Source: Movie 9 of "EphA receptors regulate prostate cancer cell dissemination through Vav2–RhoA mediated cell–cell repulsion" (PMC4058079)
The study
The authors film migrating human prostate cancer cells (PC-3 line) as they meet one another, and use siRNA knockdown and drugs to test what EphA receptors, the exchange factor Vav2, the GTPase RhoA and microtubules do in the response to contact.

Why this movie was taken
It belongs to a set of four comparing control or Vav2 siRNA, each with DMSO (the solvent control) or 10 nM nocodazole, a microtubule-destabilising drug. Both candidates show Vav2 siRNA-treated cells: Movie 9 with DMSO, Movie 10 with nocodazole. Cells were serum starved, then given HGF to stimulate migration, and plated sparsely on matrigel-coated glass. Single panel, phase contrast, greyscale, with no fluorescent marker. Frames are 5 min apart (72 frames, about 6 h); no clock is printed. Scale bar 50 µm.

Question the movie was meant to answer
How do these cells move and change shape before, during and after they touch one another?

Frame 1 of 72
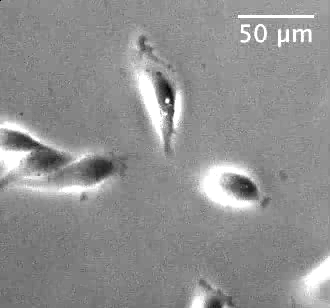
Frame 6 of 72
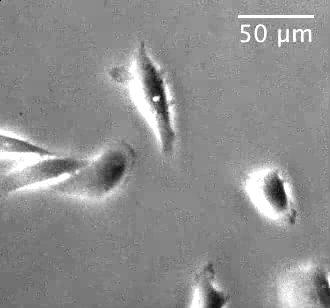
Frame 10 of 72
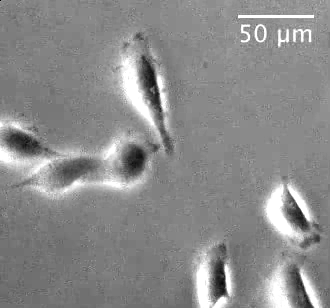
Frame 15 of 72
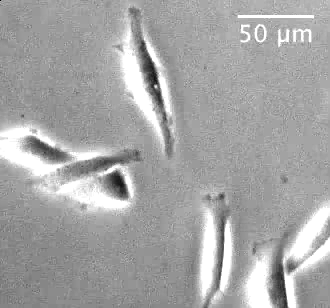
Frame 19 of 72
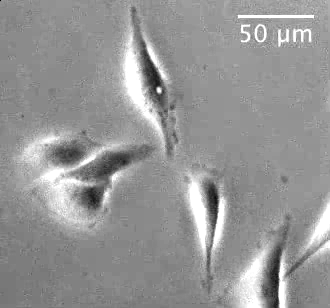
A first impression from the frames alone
One small patch of matrigel is used repeatedly as anchor, meeting point and rear attachment. Frames: the upper cell's tail tip holds one place in frames 1-19. Fronts meet close to it in frames 21-23. After other shapes in between, the pair's free tail tip returns to within a few micrometres of it in frames 35-43. The upper cell's joined rear lingers within several micrometres of it around frames 61-67. A fixed debris speck argues against stage drift as the cause of this coincidence. Established: migrating cells can leave adhesive membrane fibres and deposited or remodelled matrix behind. Inference: the first long-lived adhesion may leave a sticky footprint or fibre that later cell ends reuse, so some apparent cell-cell persistence could really be shared attachment to the substrate. The notes treat each anchoring separately.

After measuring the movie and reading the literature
A cell's tail is twice on one spot
One cancer cell's tail tip sits on the same spot, to within about a micrometre, before a collision and again about an hour later; the simplest but unproven reading is that this one tail never let go, rather than that several cell ends reused a sticky patch of matrix.

What cannot be shown comes first. There is no adhesion marker, the site is never seen bare, and a template test found no tail foot in any of the 13 frames 21-33. Whether the tail was held throughout is therefore inferred, from one cell.

What is seen is precise. The upper cell, recognisable by a bright granule, starts with its tail tip fixed. After correcting for small drift, its dark foot is found in 19 of 19 frames 1-19, and again in 11 of 11 frames 34-44. The two positions agree to about 0.5 um by template matching, or 0.7 um by a noisier tip reading that failed in three frames. While the foot is visible the granule lies 32 to 59 um away, so the body travels and the foot does not.

Did the foot come back, or never leave? After the collision the tail broadens into a ruffling edge (20-24) and could have let go. By 25-27 it again tapers into the spot by eye. From 28 to 33 the lower cell's bright halo covers it; a mark there is no stronger than others along the halo edge. When the halo clears, a thin stalk with its own foot stands beside the lower cell, and by 41-43 it plainly belongs to the granule-bearing cell. One tail, hidden for a while, would explain anchor, meeting place and 'return' together. I put this at about 0.7, and re-anchoring on a residue at about 0.2.

The late reuse is weak. The upper cell's new rear sweeps past the spot around frames 60-62, thins into a link beside it, with off-centre matches up to 0.68, and stops 5-6 um beyond at 67-72. A window that wide covers about a third of its path.

In 0 of 4 other movies did I see several cell ends use one spot, by eye on sampled frames. Single held or dragged tails occur in control and knockdown cells, and one control cell travels back along its own tail fibre after repelling. Nothing here ties the behaviour to Vav2.

The paper shows this field in Fig. 6A, confirming Movie 9, but only to mark direction; the parts I read do not discuss tail anchorage. Respreading along retained fibres, footprint memory and adhesive tracks are published. What remains is one example of a tail that may survive a contact and serve as the route for reversal.

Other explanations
1. Release, then re-anchoring on a residue or fibre (the reader's idea). For: the low scores in 21-33 leave time for release; the late rear parks 5-6 um away with off-centre matches up to 0.68 in 62-65; footprints and tracks are established elsewhere. Against: the foot in both epochs appears to be the same cell's; the late stop is within chance; no residue is seen. Not testable, as the site is never bare. About 0.2.
2. The lower cell's rear shares or takes over the foot. For: its dark body tapers to it in 34-36. Against: by 37-41 its end is separate from the stalk, with its own filaments, and it leaves without the foot. About 0.07.
3. Stage drift, splicing or another artefact. Against: specks fix drift to a few px; large frame differences at 14-15 and 58-60 go with brightness steps. About 0.01.
4. Pre-existing matrigel defect. Not testable. About 0.02.

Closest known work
Nearest: PMC7614879 (opened): retraction fibres tethered at their tips persist through mitotic rounding and guide respreading. Same: a retained tether and respreading along it. Differs: mitosis, not collision. What is left as new is one example beside a failed repulsion, with retention inferred.
PMC8257581 (opened): cells leave long-lived footprints that bias their later path. Same: return to visited ground. Differs: deposit shown with conditioned substrates; no residue shown here.
PMC10431708 (opened): fibroblasts leave integrin-beta5 anchored tracks that cancer cells adhere to and follow. Differs: cell-free tracks, imaged directly, between cell types.
PMC5988567 (abstract only): matrix adhesions are disassembled at neural crest contacts. Differs: here a tail foot beside a contact may survive it.

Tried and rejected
Wide-box tip tracking failed when neighbours entered the box; the narrow box failed at 34-36. Template test for the foot in 21-33 found no frame above 0.6. Edge-following test for the hidden foot was inconclusive: equal or stronger marks lie elsewhere on the halo edge in most frames. At cut-offs of 0.6 and 0.7 a debris speck outscored the spot. The template scan in other movies matched background and was discarded. Granule tracking was lost after about frame 49. Not done: dwell statistics for every cell end, randomised positions from all tracks, dwell comparison with control cells. Cannot be done from this movie: residue at a bare site, adhesion staining.

